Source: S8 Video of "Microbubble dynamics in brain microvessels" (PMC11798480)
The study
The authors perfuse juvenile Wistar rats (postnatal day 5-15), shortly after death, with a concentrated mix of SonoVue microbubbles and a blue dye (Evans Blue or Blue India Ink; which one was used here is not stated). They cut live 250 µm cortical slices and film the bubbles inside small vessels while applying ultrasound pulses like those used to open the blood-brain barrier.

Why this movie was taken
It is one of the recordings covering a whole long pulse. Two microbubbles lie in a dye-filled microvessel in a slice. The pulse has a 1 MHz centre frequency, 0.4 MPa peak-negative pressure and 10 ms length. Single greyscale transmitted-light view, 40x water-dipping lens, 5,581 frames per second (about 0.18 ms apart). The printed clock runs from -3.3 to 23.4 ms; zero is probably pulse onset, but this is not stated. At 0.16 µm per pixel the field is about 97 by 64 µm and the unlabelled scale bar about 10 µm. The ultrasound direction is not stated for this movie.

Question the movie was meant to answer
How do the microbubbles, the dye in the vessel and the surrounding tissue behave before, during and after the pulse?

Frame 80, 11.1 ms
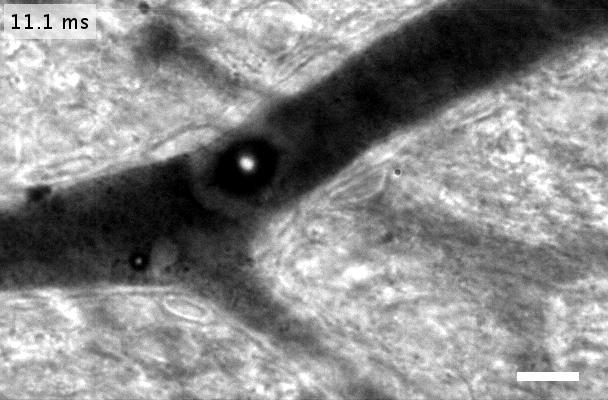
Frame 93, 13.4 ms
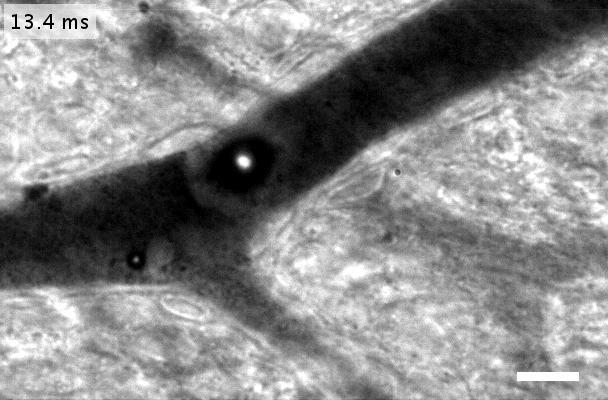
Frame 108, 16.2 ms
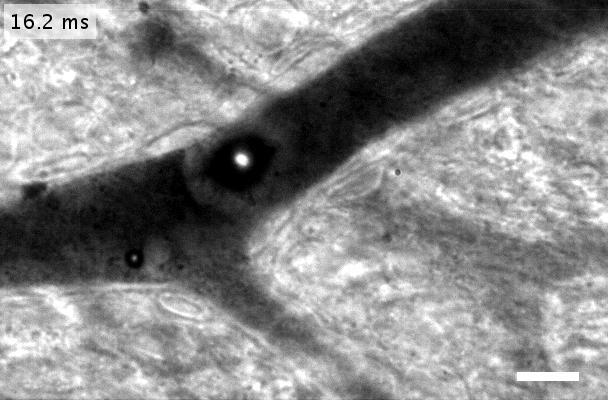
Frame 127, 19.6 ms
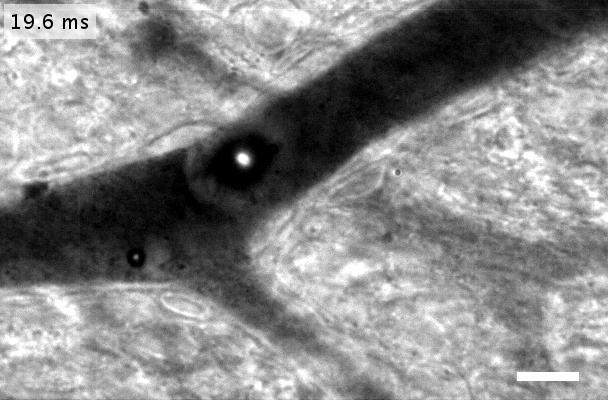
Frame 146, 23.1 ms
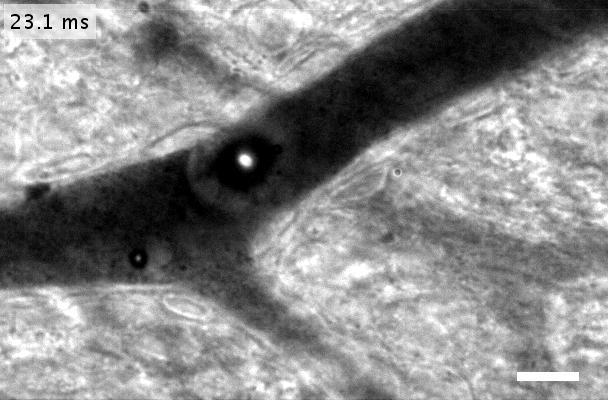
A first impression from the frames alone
Inward pull on the wall outlasts the 10 ms pulse with almost no further relaxation. Frames and earlier measurements: tissue 12-20 µm from the larger bubble is drawn in by about 0.5 µm during the pulse. It eases by less than 0.1 µm when the drive stops, then stays near 0.4 µm for at least 13 ms, while the disc narrows in one frame step. Distant tissue shows only the shared slice sway. A purely elastic wall held in only by an oscillating bubble should let go at once. Inference: something holds the narrowed state, such as slow poroelastic refilling, fluid lost from this segment, a bubble lodged at a new depth, or material adhering the bubble to the wall. A residual wall strain that outlives each pulse could add up over a pulse train.

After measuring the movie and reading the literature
Vessel stays pinched after the ultrasound pulse stops
In one filmed brain vessel, the wall drawn inward around an ultrasound-driven microbubble lets go only partly when the sound stops, and about 60 % of the local strain is still there 13 ms later.

What cannot be tested comes first: the movie ends 13 ms after one pulse, so neither permanence nor build-up over pulses is known, and the inward residual was found at one bubble (1 of 2 in this movie, 0 of 3 other movies).

During the pulse, tissue on both sides of the larger bubble is drawn toward it. After slice motion was subtracted, tissue 10-16 µm away stood 0.69 µm inward at pulse end and 0.49 µm inward 12-13 ms later. The opposing walls 9-16 µm along the vessel closed by 1.03 µm and stayed closed by 0.67 µm. The dye-filled lumen, 16.6 µm wide, narrowed by 2.3 µm and ended 1.7 µm narrower, mainly at the upper wall; the lower dye edge mostly recovered. Image blur makes almost no false motion, and control positions show far smaller or opposite strain, though not exactly zero. The residual is real; its size varies with side and distance, from 33 % to over 90 % kept.

The first reader's 'almost no further relaxation' is wrong. About 40 % of the strain recovers over 10 ms, time constant 3.6 ms, then levels off or continues as a 60 ms tail; the tail to zero fits slightly better.

The cause is inferred. At onset the tissue strained 4.0 % in under 2 ms; after release only 1.3 % came back in that time. A linear material under steady load should retrace its onset, but the bubble moved in the first millisecond, so steady force is doubtful. A candidate for a changed resting state is seen: the undyed patch vanishes at onset and a pale crescent then stays round the bubble. That this, expelled fluid or lost gas holds the wall is untested, and plain slow tissue recovery remains a strong rival.

Elsewhere, S5 and S6 keep outward residuals, and a weak inward pull in S4 recovers.

The paper maps only maximum displacement. S5 Fig shows this vessel after ultrasound, by eye still dented, but discusses streaming. The S1 File mentions vasoconstriction in larger vessels without numbers; here narrowing begins in the first driven frame, too fast for muscle. The nearest paper, in chick membrane, reports sustained deformation but dilation at 1 s; hydrogel channels return in 1-2 ms. What is new is one release curve, of modest interest unless it accumulates.

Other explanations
1. Slow viscoelastic or poroelastic recovery alone, about 35 %. For: residuals also follow outward pushing in S5 and S6; the ~60 ms tail to zero fits slightly better. Against: release much slower than onset, if force was steady; S5 Fig colour panel still looks narrowed, by eye. Deciding test, not possible here: recording for 0.1-10 s.

2. Bubble or attached material tethered to the wall, about 10 %. For: pale material between bubble and upper wall; dye-edge residual mainly at the upper wall; bubble creeps about 0.5 µm after the pulse. Against: tracked tissue below the vessel also stays in (60 % kept).

3. Active vasoconstriction, about 5 %. For: S1 File mentions it in larger vessels. Against: narrowing starts in the first driven frame and centres on the bubble; smooth muscle is slower (established knowledge). No muscle blocker was used.

4. Focus, rotation or tracking artefact, about 5 %. Against: blur test, control positions, opposing walls. For: near-bubble sharpness does not fully return and controls are not exactly zero.

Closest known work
Nearest: PMC10945333 (opened by passages), chick chorioallantoic membrane. Same: rapid local invagination or expansion and sustained diameter change. Differs: 1-3.5 MPa, living flowing vessels, all vessels dilated at 1 s, constriction only on the minute scale.

PMC7605868 (opened by passages): single bubble, 1 MHz, 10 ms, hydrogel channel. Same: fast load, slow creep, release, small residual mismatches possibly plastic. Differs: outward push, return in 1-2 ms, nearly complete.

PMC11798480 (source, opened): maximum inward displacement, unquantified vasoconstriction remark.

What is left as new: the millisecond release curve of an inward-drawn brain vessel, about 60 % of strain kept at 13 ms, in one event. PMC5038340, PMC13264341, PMC9232457 were seen only as search results.

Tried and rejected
Affine baseline subtraction absorbs part of the bubble's own field; rigid baseline used instead. Single-side radial curves near the bubble rejected because patches mis-lock. Thresholded disc diameter rejected because it merges with dark dye. Distension of the upper-right limb by dye edge (+0.15 µm) not confirmed by tissue tracking, so axial fluid displacement is unproven. Tests that could not be run: longer recording, repeat pulses, calcium-free or relaxant medium, depth imaging. A search for the classic microsecond vessel-invagination paper did not return it.

